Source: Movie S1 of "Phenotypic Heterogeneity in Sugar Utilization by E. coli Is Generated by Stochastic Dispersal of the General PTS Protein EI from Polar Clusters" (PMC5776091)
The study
The authors use fluorescence time-lapse microscopy of live Escherichia coli to follow where EI, a general protein of the phosphotransferase system (PTS) for sugar uptake, is located in single cells over time. EI was already known from snapshots to form clusters, mainly at the cell poles or mid-cell.

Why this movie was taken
It is part of the basic description of EI in exponentially growing cells (minimal medium with glucose, OD600 about 0.2, on an agarose pad). Red is EI-mCherry; green is ZapA-GFP, a marker of the septum location; both are expressed from their native chromosomal loci. Gray is phase contrast, showing the cell outline. Five panels each centre on one cell, chosen as examples of the authors' groups: non-Dyn (left), Dyn-1P (second), Dyn-OP (two stacked panels) and UC (right). One image per minute for 10 min; the printed clock runs from 00 to 10 min. No scale bar is visible in the frames supplied.

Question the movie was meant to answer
How is EI distributed in each cell, and does that distribution change over the 10 min, and if so how and where relative to the poles and septum?

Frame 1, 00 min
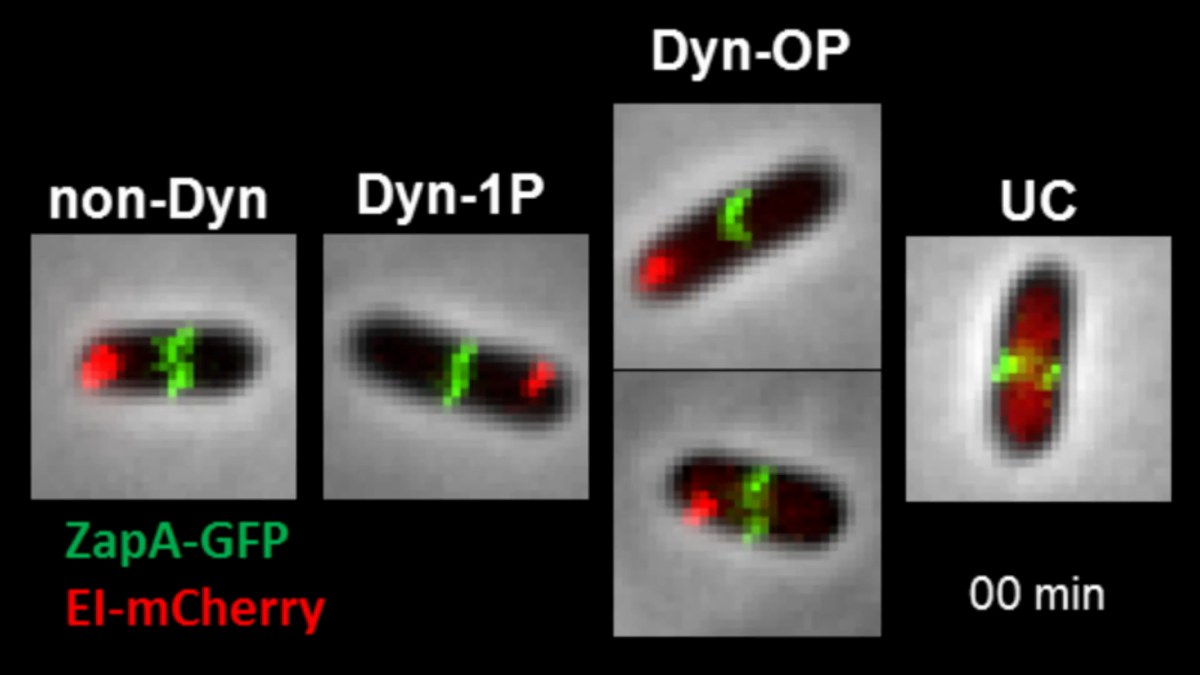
These five E. coli cells are growing on glucose, which they import through the PTS. EI starts this relay: it takes phosphate from phosphoenolpyruvate and passes it to HPr, which hands it on to the sugar-specific permeases that phosphorylate sugar as it enters. EI is a soluble protein, and a free protein of its size should cross a cell within seconds (a 72 kDa fusion diffuses at about 2.5 µm²/s in E. coli, PMC3636022). A focus that lasts between one-minute images must therefore be a slow assembly, be held at a site, or be continually replenished, and the movie tests whether such foci stay put, move or disperse.

Each cell has already assembled a division ring, since ZapA, which binds FtsZ filaments and aligns them into bundles (PMC12754632), forms a band near mid-cell. Four outlines show no clear constriction, and the Dyn-1P cell has at most a shallow waist, about a tenth of its width, so the two halves probably still share one cytoplasm. Four cells concentrate EI in a single cluster on one side of the ring. It fills the polar end in the non-Dyn cell and the upper Dyn-OP cell, but sits slightly inward of the tip in the Dyn-1P cell and toward the side wall in the lower Dyn-OP cell. Both Dyn-OP cells also show faint EI through the cytoplasm, suggesting a dispersed pool beside the cluster. In the UC cell, EI spreads through both halves without a dominant focus, so clustering is not universal even though this cell also has a ring.

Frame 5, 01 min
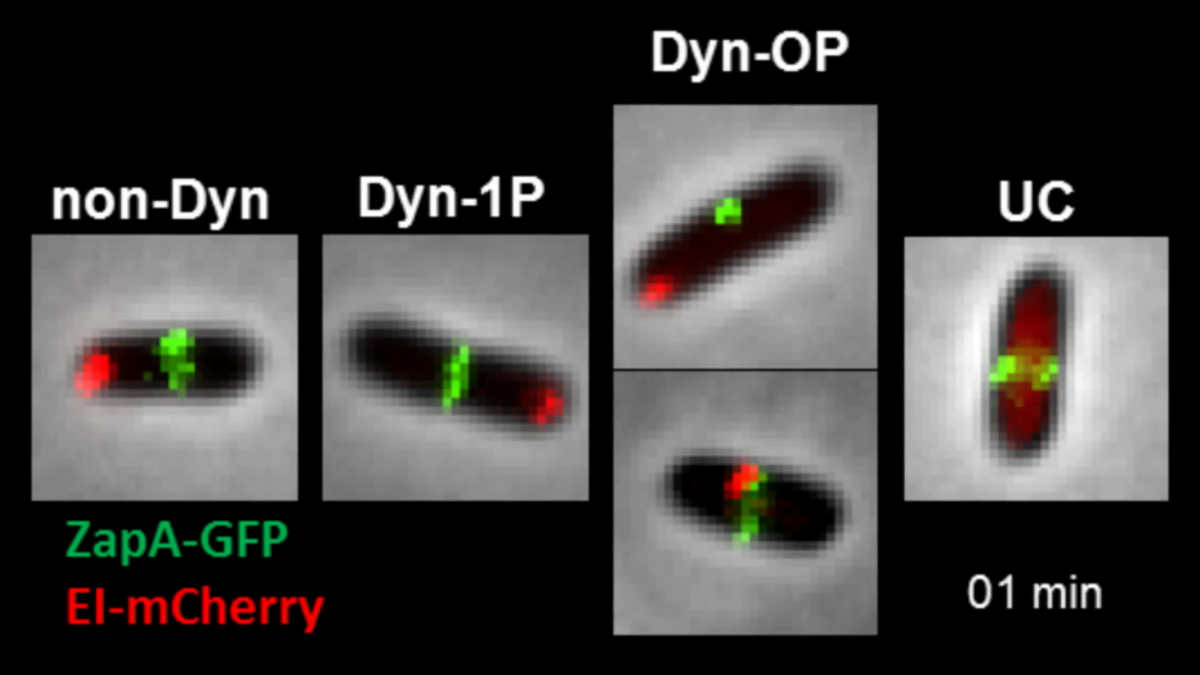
In the lower Dyn-OP cell, EI has left the polar region and now sits against the opposite side wall, touching the ZapA ring. It moved a little over a quarter of the cell length in under a minute, half of that along the cell and half across it, so this cluster is not fixed to the pole. It may have come loose and diffused as one body, or dissolved and re-formed at the septum; one image per minute cannot separate these. The fainter cytoplasmic EI in this cell also dims, which could mean recruitment into the cluster, but bleaching or display scaling could do the same.

In the upper Dyn-OP cell, EI stays polar but moves to the side of its cap, and the cluster becomes smaller and about 40% dimmer. Its cytoplasmic pool does not brighten, so this looks less like release into the cytoplasm than like fading or a focus change; the non-Dyn cluster also loses about a fifth of its signal. In the Dyn-1P cell, EI shifts from just inside the pole to the tip, a short move within the same cap, suggesting loose confinement there. EI remains dispersed in the UC cell. ZapA in the upper Dyn-OP cell shrinks from an arc to a patch at one wall, perhaps because the ring is patchy and remodelling, or partly out of focus.

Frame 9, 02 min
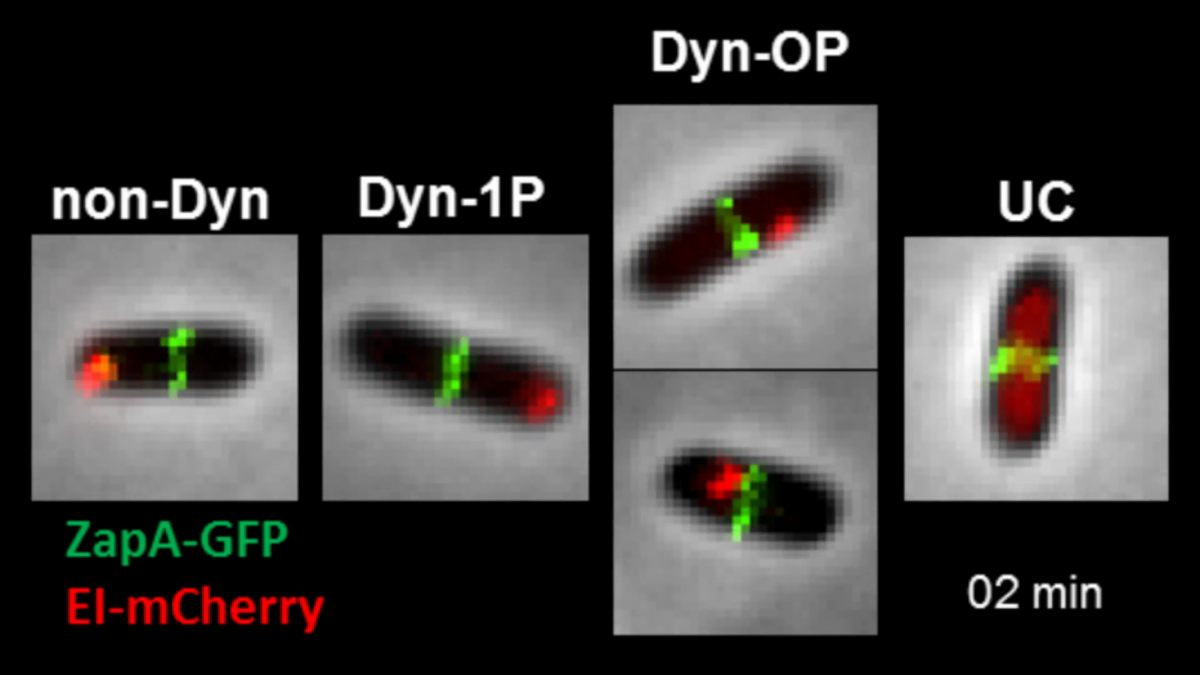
In the upper Dyn-OP cell, EI has crossed the division plane. The cluster that filled one pole is gone from there and a single cluster now lies beyond the ZapA ring, near the side wall of the other half. That is about 60% of the cell length in under a minute, so the septal plane still lets EI through, as expected without constriction. If the cell is about 3 µm long, a single assembly diffusing that far needs roughly 0.03 µm²/s, some sixty times more than protein aggregates in E. coli, at about 5×10⁻⁴ µm²/s (PMC3636022), but far less than a free protein. The cluster is therefore either much more mobile than an aggregate, or EI was released into the faint cytoplasmic pool and regrouped, which is equally possible since that pool persists.

ZapA in this cell again spans the width, so the earlier patch did not mean the ring was lost.

In the lower Dyn-OP cell, EI's centre moves slightly off the ring, by about 6% of the cell length, and away from the side wall, but its edge still adjoins the ring. The Dyn-1P cluster loosens within its cap and UC EI stays dispersed. Non-Dyn EI stays polar, and a weak ZapA signal now overlies it at the pole; in a single image this could be a stray ZapA patch or noise.

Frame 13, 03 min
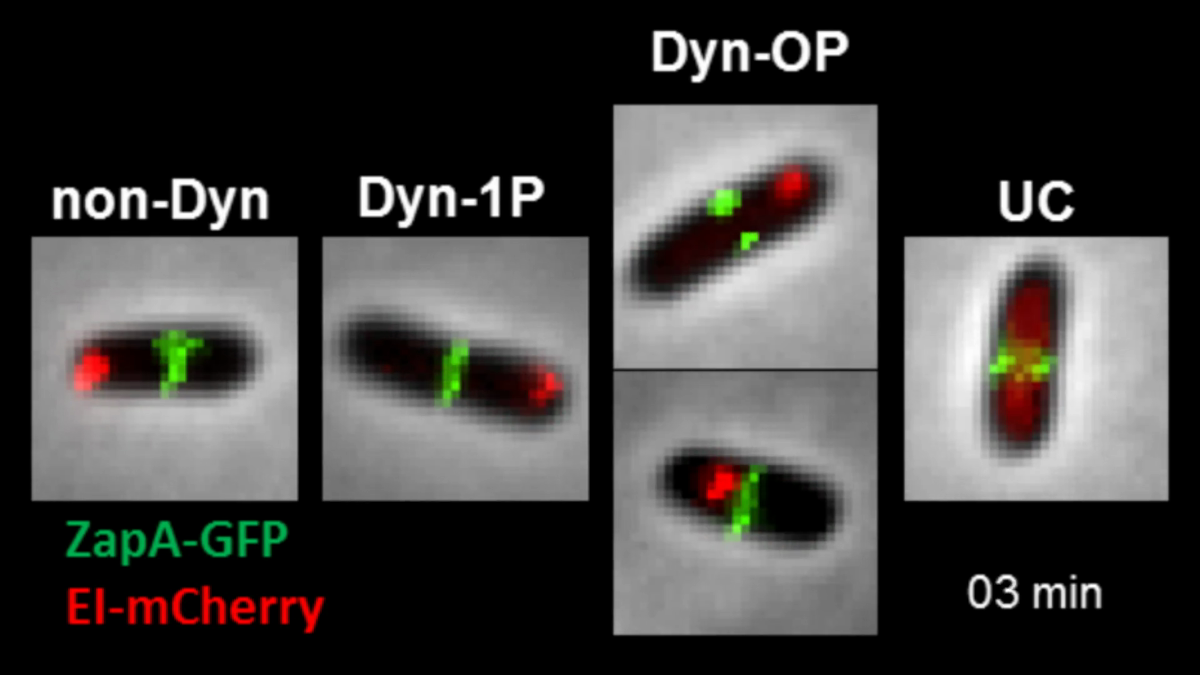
In the upper Dyn-OP cell, EI has now reached the opposite pole, so it has gone from one end to the other in two minutes, with an intermediate stop beyond the ring. In this last minute the cluster left the side wall of the far half and settled just inside the far cap, about a fifth of a cell length, a shorter step than the previous crossing. A single cluster seen partway fits one mobile assembly wandering through the cell and pausing at the pole. Exchange through the faint cytoplasmic pool, which is still there, could also produce it. The pole probably offers a favourable resting place: the nucleoid leaves room there, and other work links EI clustering to strongly curved membrane. The Min system is an unlikely carrier, since EI remains polar in cells lacking it (PMC10897333).

ZapA in this cell shows as two patches on opposite walls, as expected of a ring seen side-on.

EI in the lower Dyn-OP cell stays beside the septum in the same half, so the two Dyn-OP cells are not on a common schedule. The Dyn-1P cluster becomes uneven against its tip, again within one cap. Non-Dyn EI remains polar, and the ZapA signal that overlay it a minute ago is gone. UC EI remains dispersed.

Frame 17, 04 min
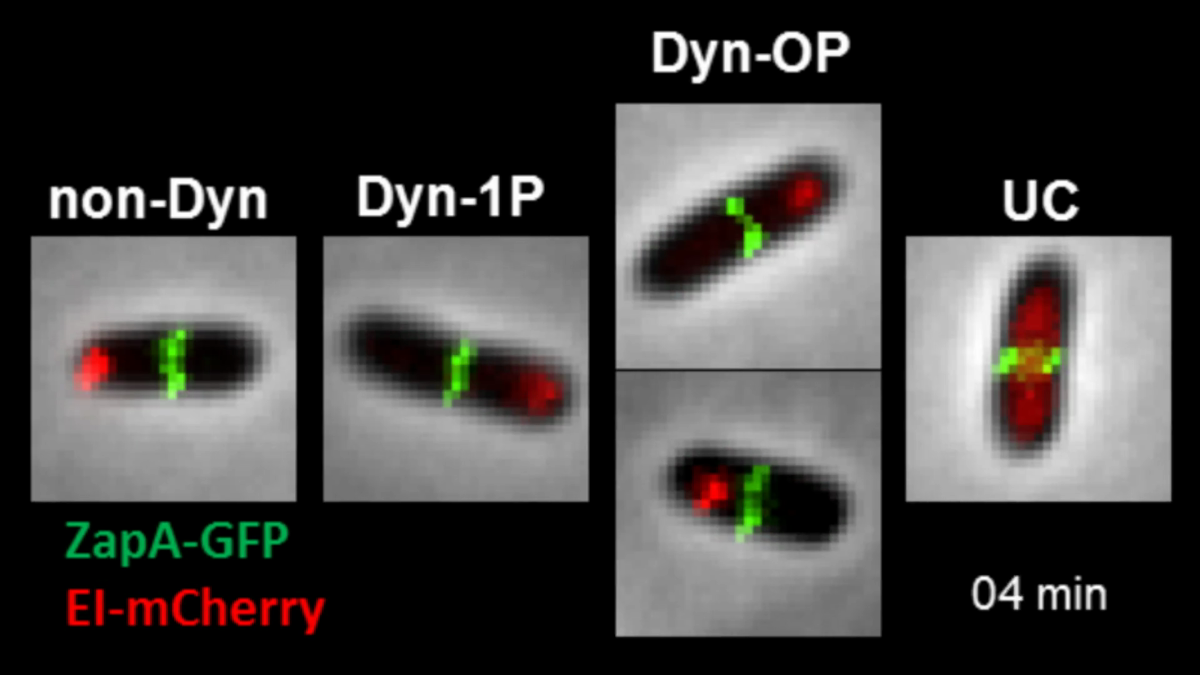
EI in the lower Dyn-OP cell is drifting away from the septum, back toward the pole it started from. A clear gap, roughly a tenth of the cell length wider than before, now separates the cluster from the ZapA ring, though it remains in the same half. This strengthens the case that EI only visits the septal region. The small step and persistent compact focus fit an assembly wandering through cytoplasm, without requiring a motor, but they do not prove it is the same assembly.

In the upper Dyn-OP cell, EI stays in the cap it just reached, so arrival there was not a momentary touch. Its cluster is slightly dimmer, by about a tenth, and closer to the cell axis. The cytoplasm does not brighten in return, so there is no sign that EI has been released; fading or a focus shift is enough to explain it. ZapA again bridges the two walls, supporting a persistent ring seen side-on.

The Dyn-1P cluster spreads into a broad, faint patch that fills its cap, nearly doubling in area while its total signal holds. EI there has loosened or moved out of focus, rather than been lost. Non-Dyn EI remains polar and UC EI dispersed.

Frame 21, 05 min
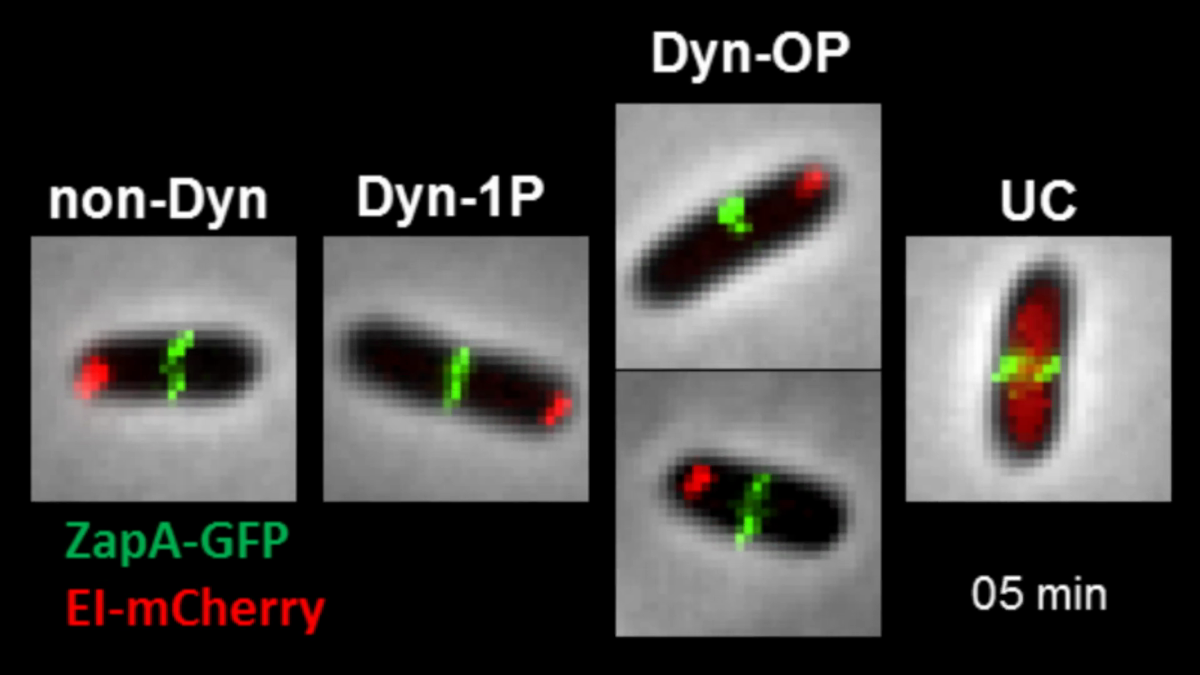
EI has come back to the polar region in the lower Dyn-OP cell, completing a pole-to-septum-and-back excursion within five minutes. Its cluster moved another tenth or so of the cell length from the ZapA ring, toward the side wall beside the cap. It left the pole within one minute but took several short steps to return, as an undirected walk might. Unlike the upper cell's cluster, it has not been seen beyond the ring.

EI in the upper Dyn-OP and Dyn-1P cells has tightened into compact foci at the very tips where broader clusters sat a minute ago. The spreading is therefore reversible: EI may have regathered against the curved cap, or the cluster may have moved back into focus. The lost signal is not regained, however. The upper cluster's total is about a fifth lower than a minute ago even though it is tighter, and the non-Dyn cluster, which hardly moves, has also faded by about a third since 00 min. Bleaching is the likeliest reason, so slow dimming alone should not be read as EI dispersing. Both cells keep a faint cytoplasmic pool.

ZapA in the upper cell is again concentrated at one wall, as at 01 min; since it recovered then, ring loss is unlikely. Non-Dyn EI stays polar and UC EI dispersed.

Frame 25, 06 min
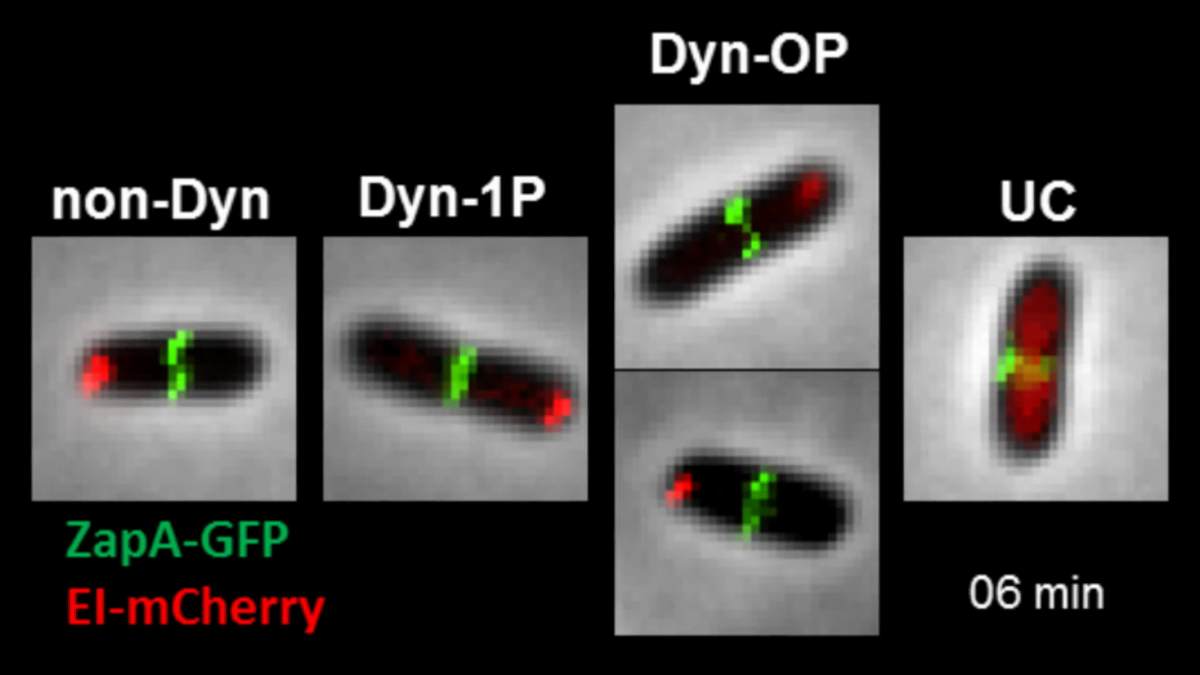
EI in the lower Dyn-OP cell has reached the extreme tip of its pole. Its cluster left the side wall beside the cap and now lies compact against the curved end, continuing the stepwise return. It has gone further into the pole than where it began, so the cap probably holds EI at several positions rather than one anchoring site. So far this cluster has stayed in one half, and only the upper cell's has crossed the ring.

In the upper Dyn-OP cell, EI loosens again, turning dimmer and broader just inside the same cap, as at 04 min. This repeat suggests that the cluster reversibly spreads or shifts in focus while remaining polar. ZapA there bridges both walls again, so the one-sided patch was transient, as expected. In the UC cell ZapA becomes stronger at one wall, probably similar ring patchiness.

Dyn-1P and non-Dyn EI stay at their poles, and UC EI remains dispersed.

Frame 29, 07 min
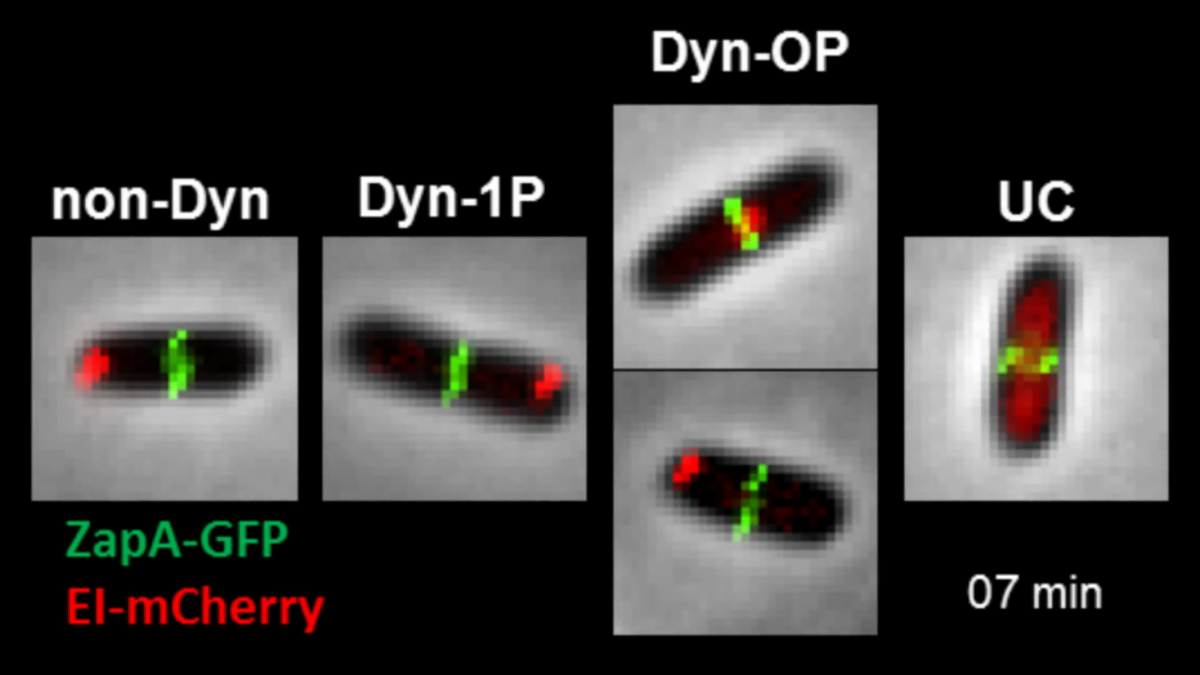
EI in the upper Dyn-OP cell has left the cap where it stayed from 03 to 06 min and returned to the septum. Its single cluster now overlaps the ZapA ring, mostly on the side it came from, having moved about 30% of the cell length within a minute. It is also the broadest seen in this cell, with about twice the signal of a minute ago, so EI may have gathered into it or the cluster may simply have come into better focus. Polar retention is therefore reversible in this cell, with minutes of residence broken by a rapid move. The cluster had loosened just before leaving, but it was also loose at 04 min and stayed, so loosening alone does not predict release. Overlap in this view does not show binding to ZapA, since a cluster inside the ring would look the same.

In the lower Dyn-OP cell, EI stays in its cap, shifting toward the shoulder, while faint cytoplasmic EI reappears in both halves. The dimming at 01 min was thus probably not permanent bleaching. The Dyn-1P cluster slides across its cap, non-Dyn EI remains polar and UC EI dispersed. ZapA in the UC cell again marks both walls, so its one-sidedness was transient.

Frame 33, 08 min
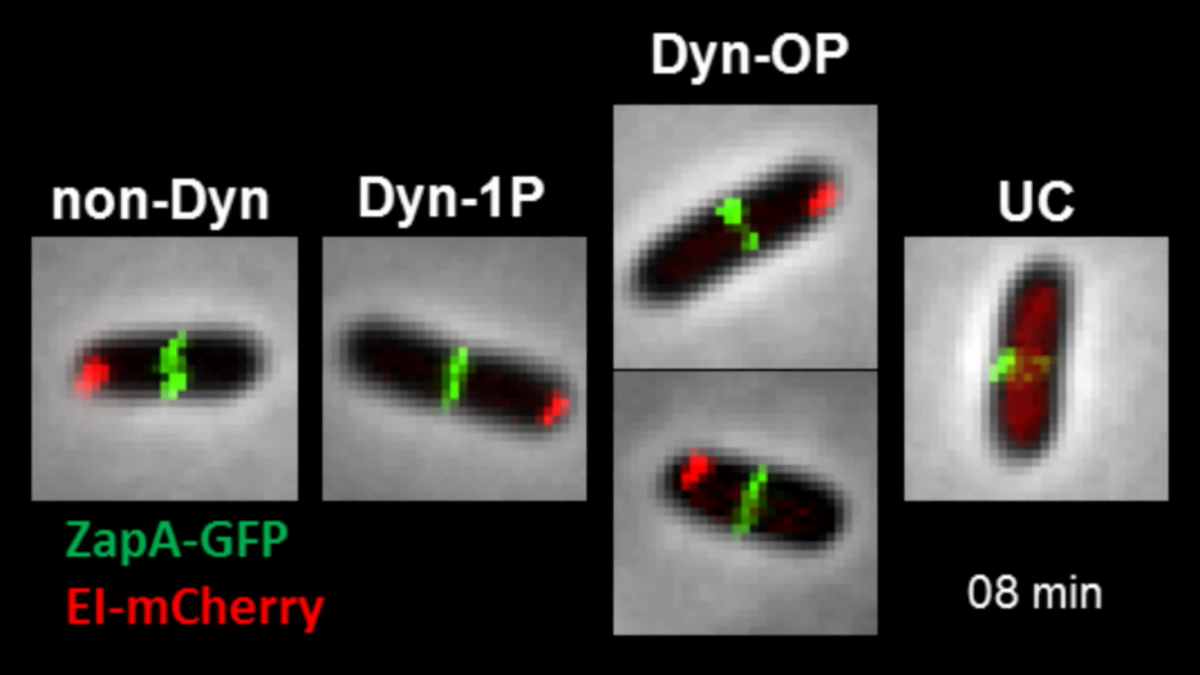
EI in the upper Dyn-OP cell has returned to the cap it left a minute ago, so its septal visit lasted less than two minutes and did not lead to another crossing. Its cluster is again compact at the tip, nearly 40% of the cell length from the ZapA ring, and no focus remains at the ring. This argues against stable EI binding there. Going out and back to the same pole also weakens the idea of regular pole-to-pole oscillation; wandering with longer stops at the pole fits better. Transfer through the faint cytoplasmic pool, visible on both sides of the ring, remains possible.

The Dyn-1P panel repeats its 05 min image, so it gives no evidence about where EI is in that cell this minute. EI in the lower Dyn-OP cell barely shifts along the polar shoulder, non-Dyn EI stays polar, and UC EI stays dispersed. ZapA in the UC cell is again stronger at one wall, which looks like recurring ring patchiness or focus change rather than ring loss.

